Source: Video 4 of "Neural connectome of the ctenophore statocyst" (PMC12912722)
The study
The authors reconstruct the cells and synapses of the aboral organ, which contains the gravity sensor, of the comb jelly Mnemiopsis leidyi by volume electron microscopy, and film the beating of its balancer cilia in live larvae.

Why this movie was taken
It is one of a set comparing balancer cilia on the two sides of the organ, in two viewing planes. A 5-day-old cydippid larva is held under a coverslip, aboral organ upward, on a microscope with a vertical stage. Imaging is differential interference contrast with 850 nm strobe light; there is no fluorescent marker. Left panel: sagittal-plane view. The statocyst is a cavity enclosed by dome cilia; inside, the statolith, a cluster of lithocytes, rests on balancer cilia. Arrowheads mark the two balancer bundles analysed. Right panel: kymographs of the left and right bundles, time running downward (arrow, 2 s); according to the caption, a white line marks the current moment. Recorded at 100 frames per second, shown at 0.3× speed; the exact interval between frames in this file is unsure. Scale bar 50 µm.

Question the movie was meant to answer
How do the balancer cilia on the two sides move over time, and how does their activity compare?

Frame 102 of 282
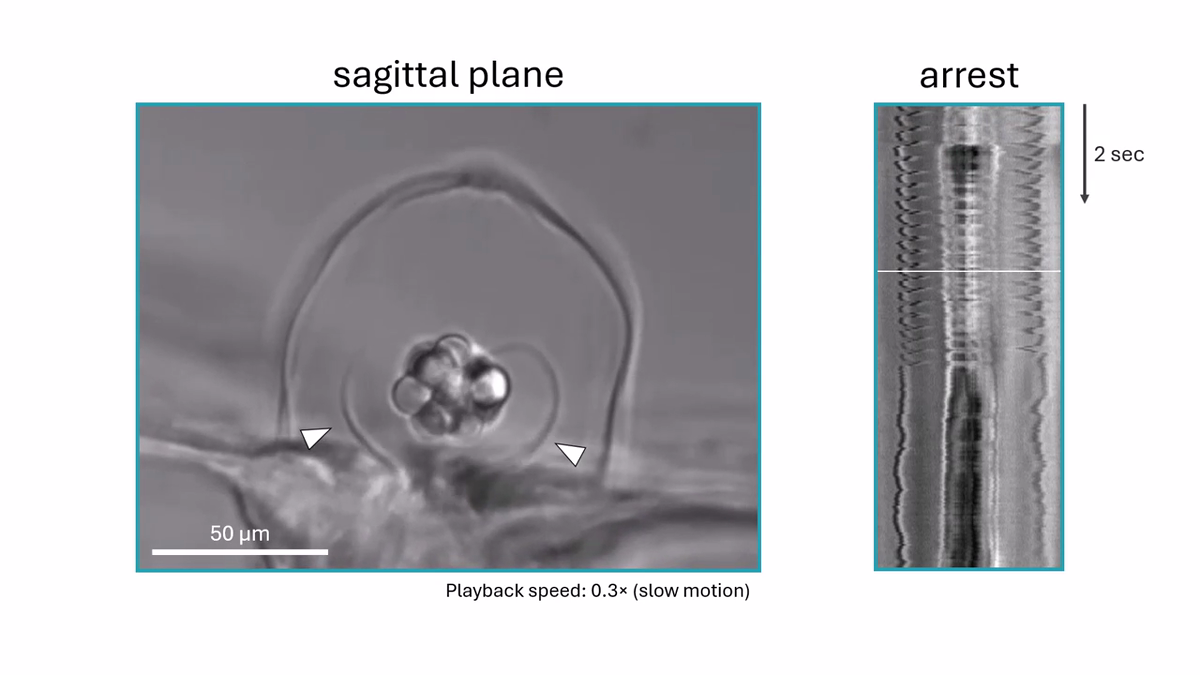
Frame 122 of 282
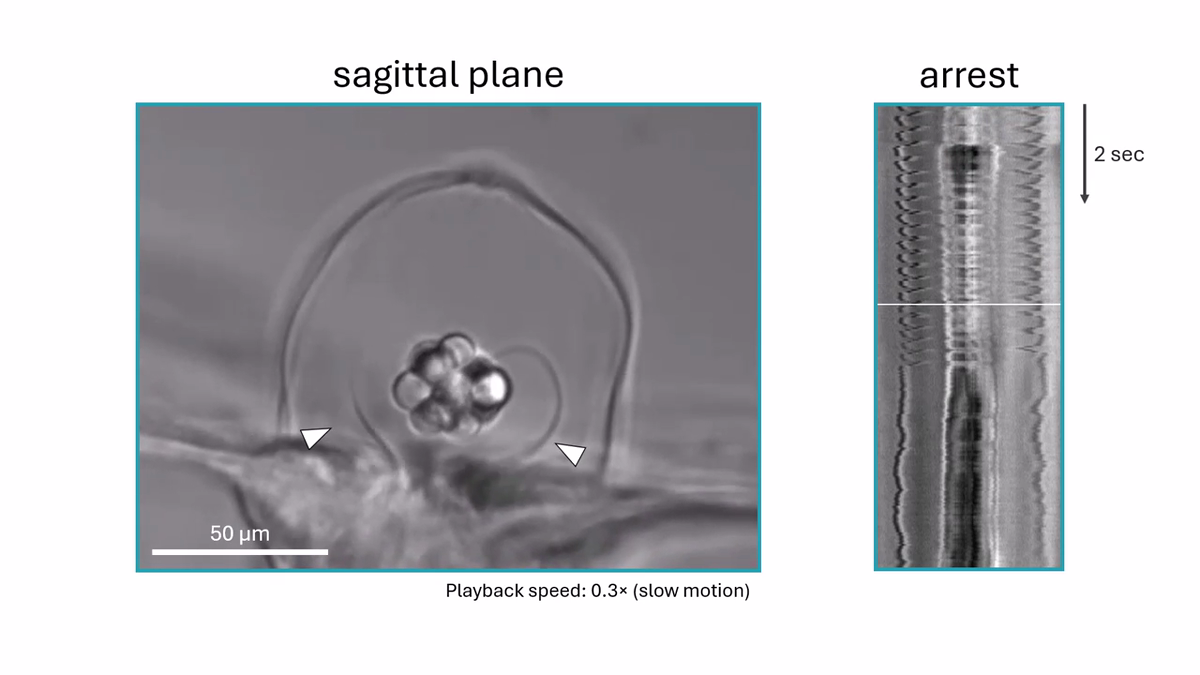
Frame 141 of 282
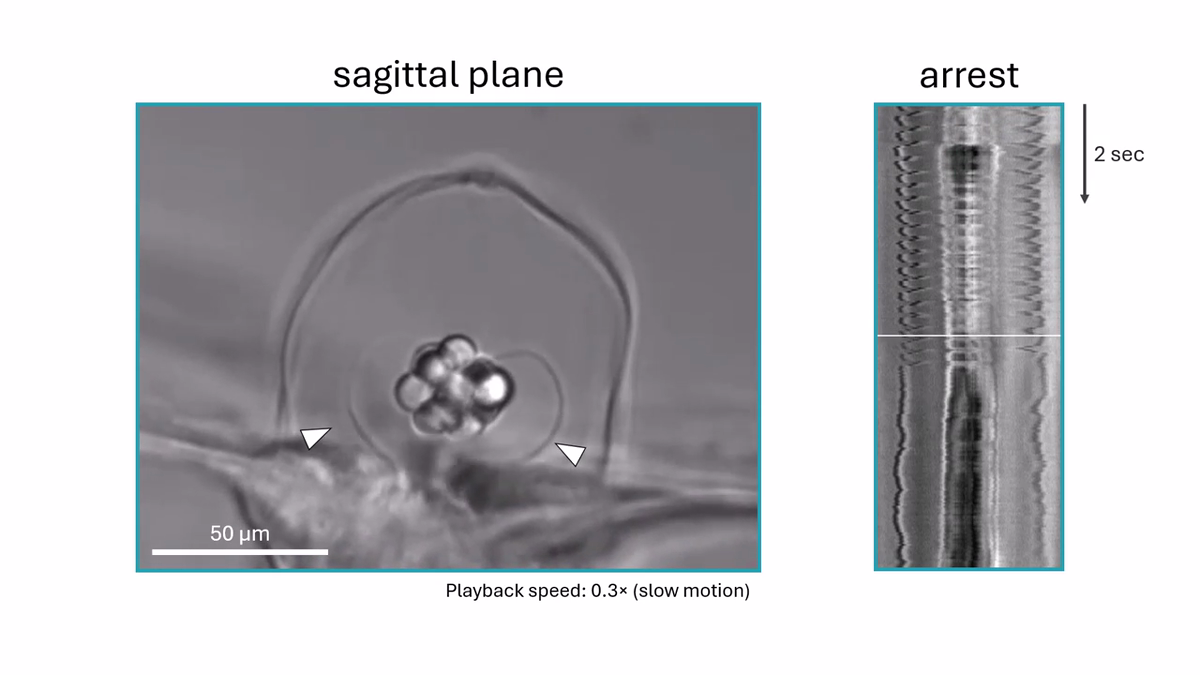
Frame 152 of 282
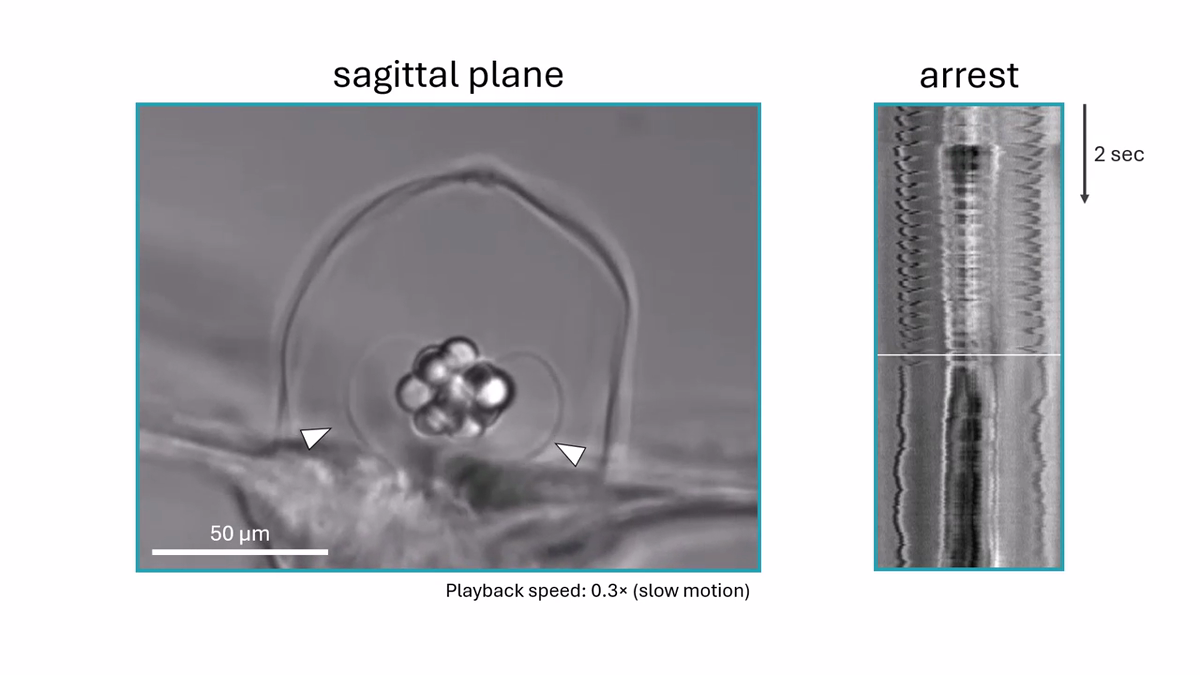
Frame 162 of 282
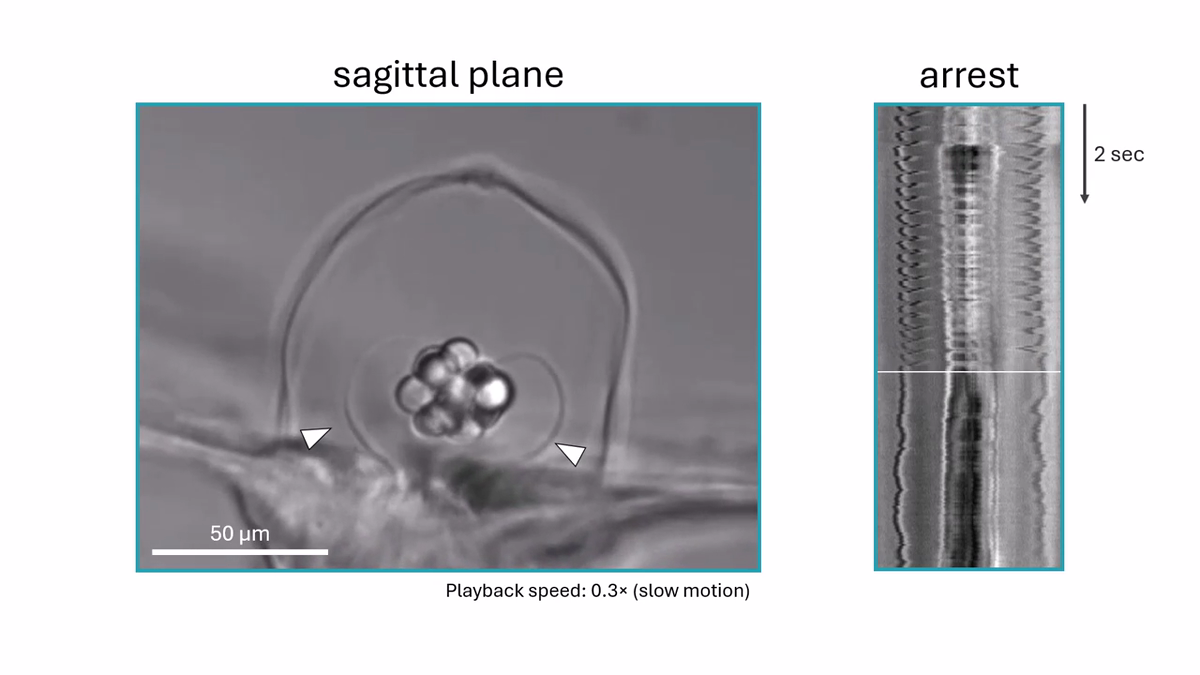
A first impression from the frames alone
The right balancer slows before arrest by resting longer between normal strokes, while the left does not slow. Frames and kymograph: the bundles start nearly in step. The right cycle then lengthens from about 0.25 to about 0.37 s (kymograph scale), while each right stroke stays quick, about 0.1 s, and several micrometres at the lower shaft. The left stays near 0.24 s and makes its last stroke without warning. Inference: whatever slows the right acts on the start of a stroke, not on dynein bending once it begins. A graded inhibitory input, or a change in membrane potential or calcium, may reach the right first. A local load change on that side is the main alternative. One-sided slowing before a shared stop is not explained by the background.

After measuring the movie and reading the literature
Balancer cilia slow mainly by pausing between strokes
In one filmed stop of a comb jelly's gravity organ, the right balancer bundle slowed over its last beats by waiting longer between strokes while the left bundle quickened slightly; mainly pause-based slowing also appears in two other clips, once without any stop, and its cause is untested.

The observation is real, in one arrest. In Video 4 I traced both balancer shafts frame by frame. Before arrest the right bundle's cycle lengthens from about 8 to 10.8 file frames. The last-10-beat trend lies in rest (about 5 to 7 frames, p=0.008); stroke duration and amplitude show no trend. The left quickens, from about 8 to 6-7 frames, and stops about eight frames after the right.

Evidence against a strong reading comes first. The right began the clip with equally slow beats and did not stop, so the link to arrest could be coincidence. Strokes last about three frames, so a small lengthening could hide; over the whole right series rest carries only 57% of cycle change. In Video 6, where the left bundle slows from about 9 to 25-30 frames, strokes also lengthen, from about 4 to 7 frames by two of three measures. The seconds are doubtful too: the kymograph arrow makes each frame 1/30 s, the playback interval, and implies 4 Hz beating where Fig. 4E plots 10-20 Hz. Times may be about three times too long; ratios hold.

What survives is that rest is the larger lever: 57-85% of cycle change in 4 of 4 bundles, in three clips and probably two larvae. In Video 5 the right bundle slows strongly and recovers without arrest, so such slowing is not specific to stopping. The paper's Fig. 4C already shows widening gaps before arrest, uncommented.

The cause is untested. The first reader proposed graded inhibition, membrane potential or calcium reaching the right first, with load as the alternative. I tested load by tracking the statolith. The right interval follows its sideways position in Videos 4 and 5 (rho 0.84 and 0.74, also beat to beat), but neither left bundle does so beat to beat, beat changes tend to precede statolith movement, and Video 6 slows with the statolith almost still. Load is therefore possible, not preferred. For inhibition, ANN_Q1Q2 synapses about equally on Q1 and Q2 and the left quickens; no neural activity was recorded. A bundle-specific drift in drive, with the statolith following, fits slightly better. Deciding needs imposed displacement, native-rate data over many arrests, and calcium imaging.

The nearest paper I opened is the source. It reports drifts, side differences and arrests but, in the passages read, does not separate rest from stroke. The older Tamm and Lowe papers could not be opened. I rate this a new case of a known kind, of modest interest.

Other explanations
1) Mechanical load from sideways statolith drift. For: right interval follows statolith position relative to the base in Video 4 (rho 0.84, 1st of 16 circular shifts, first differences rho 0.62) and in Video 5 without the two restart beats (rho 0.74, first differences 0.75). Against: clear in 2 of 4 bundles only. Video 4 left shows no relation (rho 0.14 in the expected sign); Video 5 left has a slow relation (0.66) but none in first differences (0.17, p=0.30); Video 5 right falls to 0.49 with restart beats, and to shift rank 3/17 without them. At one-beat lags the interval leads the statolith more than the reverse (0.65 v 0.38; 0.82 v 0.57), which suggests the statolith may be pushed by the changed beating. Video 6 slows with a nearly still statolith. About 30%.
2) Graded nerve-net inhibition reaching the right first (first reader). For: arrest follows; ANNs synapse on balancers. Against: ANN_Q1Q2 contacts Q1 and Q2 about equally (14, 15), the left quickens, and Video 5 right slows and recovers without arrest. No neural recording exists. About 25%.
3) Intrinsic drift in each bundle (membrane potential or calcium), with the statolith following. Fits the lag order and Fig. 4E fluctuations; untested. About 40%, including unspecified modulatory input.
4) Link to arrest is coincidence: one event, and equally slow right beats at the clip start. About 50%; does not alter the rest finding.
5) Aliasing, focus or missed strokes produce the interval trend: about 5%; a small stroke lengthening could be hidden.

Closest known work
Nearest, opened: PMC12912722 (source). Same movies; reports frequency drifts, side differences and arrests, and Fig. 4C displays lengthening gaps. Left as new: measuring that rest carries most of the rate change, the opposite left-right trends before the Video 4 arrest, and the statolith association. It cites Tamm 1980/1982/2014 and Lowe 1997 for load-dependent balancer frequency; I could not open these, so rest-phase control may already be there.
PMC5531833 (opened, passages): Platynereis ciliomotor circuit, coordinated arrests, serotonin raises frequency; no pre-arrest rest timing found.
PMC7017327 (opened, passages): review of neural control of cilia; closures with depolarisation and rising calcium; balancers as comb-row pacemakers; no balancer timing found.
PMC10272528 (opened, passages): NO and FMRFamide reduce ctenophore comb-cilia beating; different cilia.
PMC11312401 (abstract only): mouse tracheal cilia, where pH changes effective-stroke velocity as well as frequency.

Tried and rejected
Load as the leading cause, rejected after the lag, shift and first-difference tests on both sides. Strictly unchanged strokes as a general rule, rejected by Video 6. Column-threshold timing on the printed kymograph merged or missed beats and was replaced by frame tracing. The earlier dwell and stroke slopes mixed a dwell with the wrong stroke, so matched cycles were used in a check. A test whether the printed kymograph holds more detail than the frames failed to find the sampled line (best r 0.33). First statolith tracker failed, redone. In Video 6 one stroke near frame 164 was merged and that 29-frame interval was dropped in a check. Video 5 right after about frame 325 was not used.

